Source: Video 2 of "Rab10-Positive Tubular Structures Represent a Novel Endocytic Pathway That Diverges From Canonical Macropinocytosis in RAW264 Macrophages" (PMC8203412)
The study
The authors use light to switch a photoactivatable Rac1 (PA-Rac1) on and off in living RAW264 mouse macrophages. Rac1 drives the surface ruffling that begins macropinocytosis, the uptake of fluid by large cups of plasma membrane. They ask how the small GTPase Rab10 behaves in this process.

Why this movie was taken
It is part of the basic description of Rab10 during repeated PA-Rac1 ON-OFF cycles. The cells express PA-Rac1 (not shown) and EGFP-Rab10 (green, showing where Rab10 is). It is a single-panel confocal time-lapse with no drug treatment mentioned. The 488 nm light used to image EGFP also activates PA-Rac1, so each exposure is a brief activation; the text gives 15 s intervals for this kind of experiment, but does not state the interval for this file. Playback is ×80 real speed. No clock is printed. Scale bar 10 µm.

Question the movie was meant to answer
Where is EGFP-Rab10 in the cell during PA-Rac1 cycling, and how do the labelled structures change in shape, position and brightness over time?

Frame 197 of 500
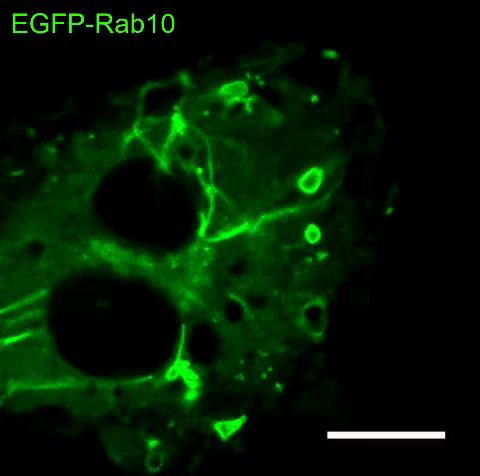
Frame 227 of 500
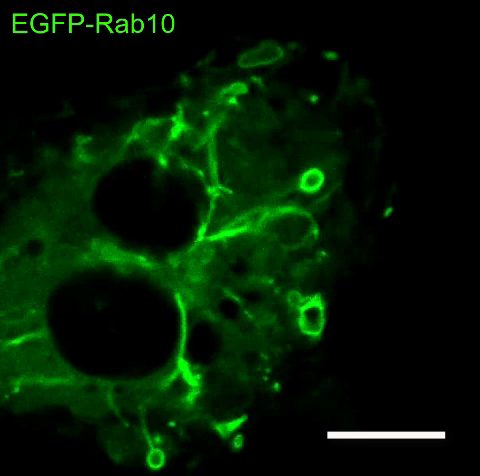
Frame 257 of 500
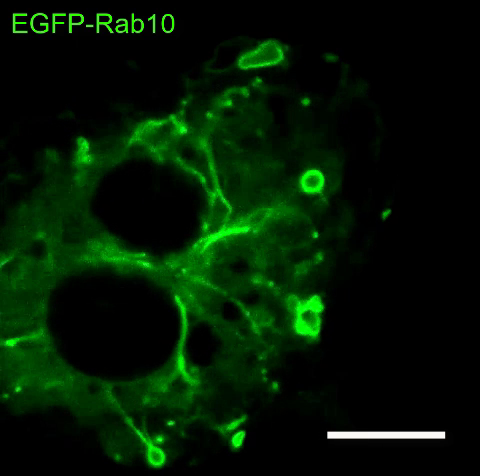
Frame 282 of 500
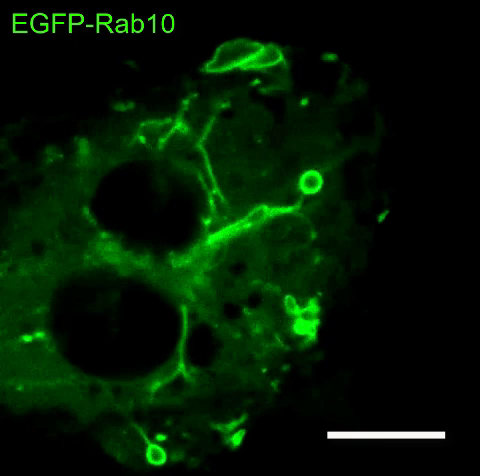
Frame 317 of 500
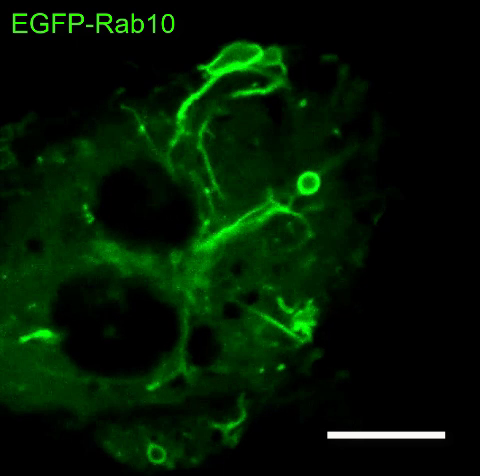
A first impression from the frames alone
Strong Rab10 loading and full tubulation are separated by a long, variable delay. Frames: the ring has a strong rim by frame 197, puts out only brief spurs, and stays round past frame 357. By frame 367–372 a thick tubule leaves it, and by frame 385 it is a small, dim, square profile. The first peripheral ring tubulated soon after loading. Inference: Rab10 density alone does not set the timing. A second switch (motor or effector engagement, a lipid change, loss of osmotic tension, or a Rac1 OFF step) may release tubulation.

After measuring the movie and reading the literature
One Rab10-coated cup waits minutes before collapsing
In one mouse macrophage, one small membrane cup brightly coated with the protein Rab10 kept its round body for about nine minutes and then drained within about a minute as a thick tube left it, while four other coated cups in the cell made tubes sooner; what sets the wait is untested, and a focus shift hides when its first thin tube appeared.

Rab10-coated premacropinosomes are membrane cups which, the source paper says, turn into tubules instead of closing. The reader claimed that one cup stayed loaded and round for long before tubulating, and that a second switch must set the timing. That switch cannot be tested here: this cell has no z-stack, light record, motor or pressure probe.

The wait itself is real, for one ring of five in one cell. The movie has 100 distinct images about 15 s apart. The ring loads by f197, keeps nearly the same body size to f362, has a thick tubule at f367 and is almost gone by f392. It waits about nine minutes and drains in about one. The other four rings make a lasting tubule after about 0.3 to 5 minutes, judged by eye; two of those lags are compromised by the movie start or focus steps.

Several measurements go against the reading. The ring is not limited to brief spurs: a thin tether joins it to the old tubule from f282 to about f347. The tether appears exactly at a focus step, so earlier tubules may have been out of plane; f362 is another large image change. The rim is clipped for most of the wait, so Rab10 density may have changed. Focus does not readily explain why the body keeps its size and then shrinks over five images.

Other movies, one each, narrow the causes only loosely. EHBP1 loads with Rab10 on rings that stay round. EHD1 is not enriched when the first tubule appears and rises as the body starts to drain, before a gain jump. With nocodazole, loaded bodies persist with short tubules. But Fig 4B shows a tubule extending along microtubules for three minutes from a body that stays large, and the bottom ring here behaves alike. Microtubule engagement alone therefore does not drain a body. None of the movies opened showed a long tubule-free wait followed by abrupt collapse; they were not scored ring by ring.

The best guess, inferred at about 40%, is that drainage awaits a local mechanical step at the neck, perhaps productive pulling. Loss of pressure or neck reopening is the main rival.

The paper prints this ring (Fig 1D) and already shows loading, extension and drainage apart (Fig 4), but measures no wait. Motor-adaptor recruitment and osmotic release are known second steps elsewhere. What is new is one measured long wait and unequal lags among five rings: a modest new case of a known kind.

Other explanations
1) Focus: early tubules lay out of plane. FOR: tether and tail appear exactly at a focus step; f362 is another large change. AGAINST: body area stays near 440-515 px until f362 and then falls over five images. About 60% that tubulation began earlier than seen; about 10% that it explains the whole effect.
2) Pressure or neck closure/reopening: about 25%. FOR: ring nearly round in the later wait (aspect 1.04-1.2 at f257-362), then square; osmotic loss precedes tubulation of closed macropinosomes. AGAINST: the paper's FM4-64 text says tubulating cups are open.
3) Late Rab10 threshold: about 10%. Not excluded because the rim is clipped; integrated signal is flat then falling.
4) Late EHBP1: about 5%. In Video_7 it rises with Rab10 on round rings (pixel correlation 0.65-0.82; one movie).
5) Late EHD1: about 10%. In Video_8 the first Rab10 tubule is at i14, with body EHD1 0.94 of control; EHD1 rises 0.98 to 1.36 over i16-19 as the body starts to drain. One movie, fixed masks, gain jump at i20. It argues against EHD1 starting tubules, but is compatible with a role in drainage.
6) Rac1 OFF step: about 5%. Light times are not recorded in the file. By eye no other ring collapses at f367; not measured.
These are not mutually exclusive.

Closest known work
NEAREST, opened: PMC8203412 (source). Same ring; already shows loaded bodies without long tubules (Fig 4C) and extension without drainage (Fig 4B). Left as new: only the measured wait of about 9 min for one ring, and the unequal lags of five rings in one cell.
PMC8325962 (passages opened): JIP4 recruited via PtdIns3P/Phafin2 to tubulating macropinosome subdomains, knockout suppresses tubulation; cites phospho-Rab10 recruiting JIP4 to damaged lysosomes. Same idea of a second, motor-linked step; different compartment.
PMC9630563 (passages opened): osmotic shrinkage lies upstream of tubulation in closed macropinosomes; no Rab10 delay in the passages read.
Search abstracts only, not opened: PMC12459091 (JIP4/RILPL1 motor forces, lysosomes), PMC9203271 (osmotic shrinkage), PMC8339009 (Rab10 at Salmonella invasion sites).

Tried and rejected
Constant-density claim: dropped, rim clipped. Automated tether contrast: before f282 it mixes in the old tubule and the ring edge, and some of its values are as high as later ones, so it neither proves nor excludes an earlier tether; frames were judged by eye. EHD1 rise from i20 in Video_8: discarded, field mean jumps 27.5 to 59.5. Fixed lag across rings: not supported by five rings scored by eye, though two of the five lags are compromised (start of movie, focus steps). Not possible here: z-stack, recorded light times, probes in this cell. Not done: ring-by-ring lags in other movies.

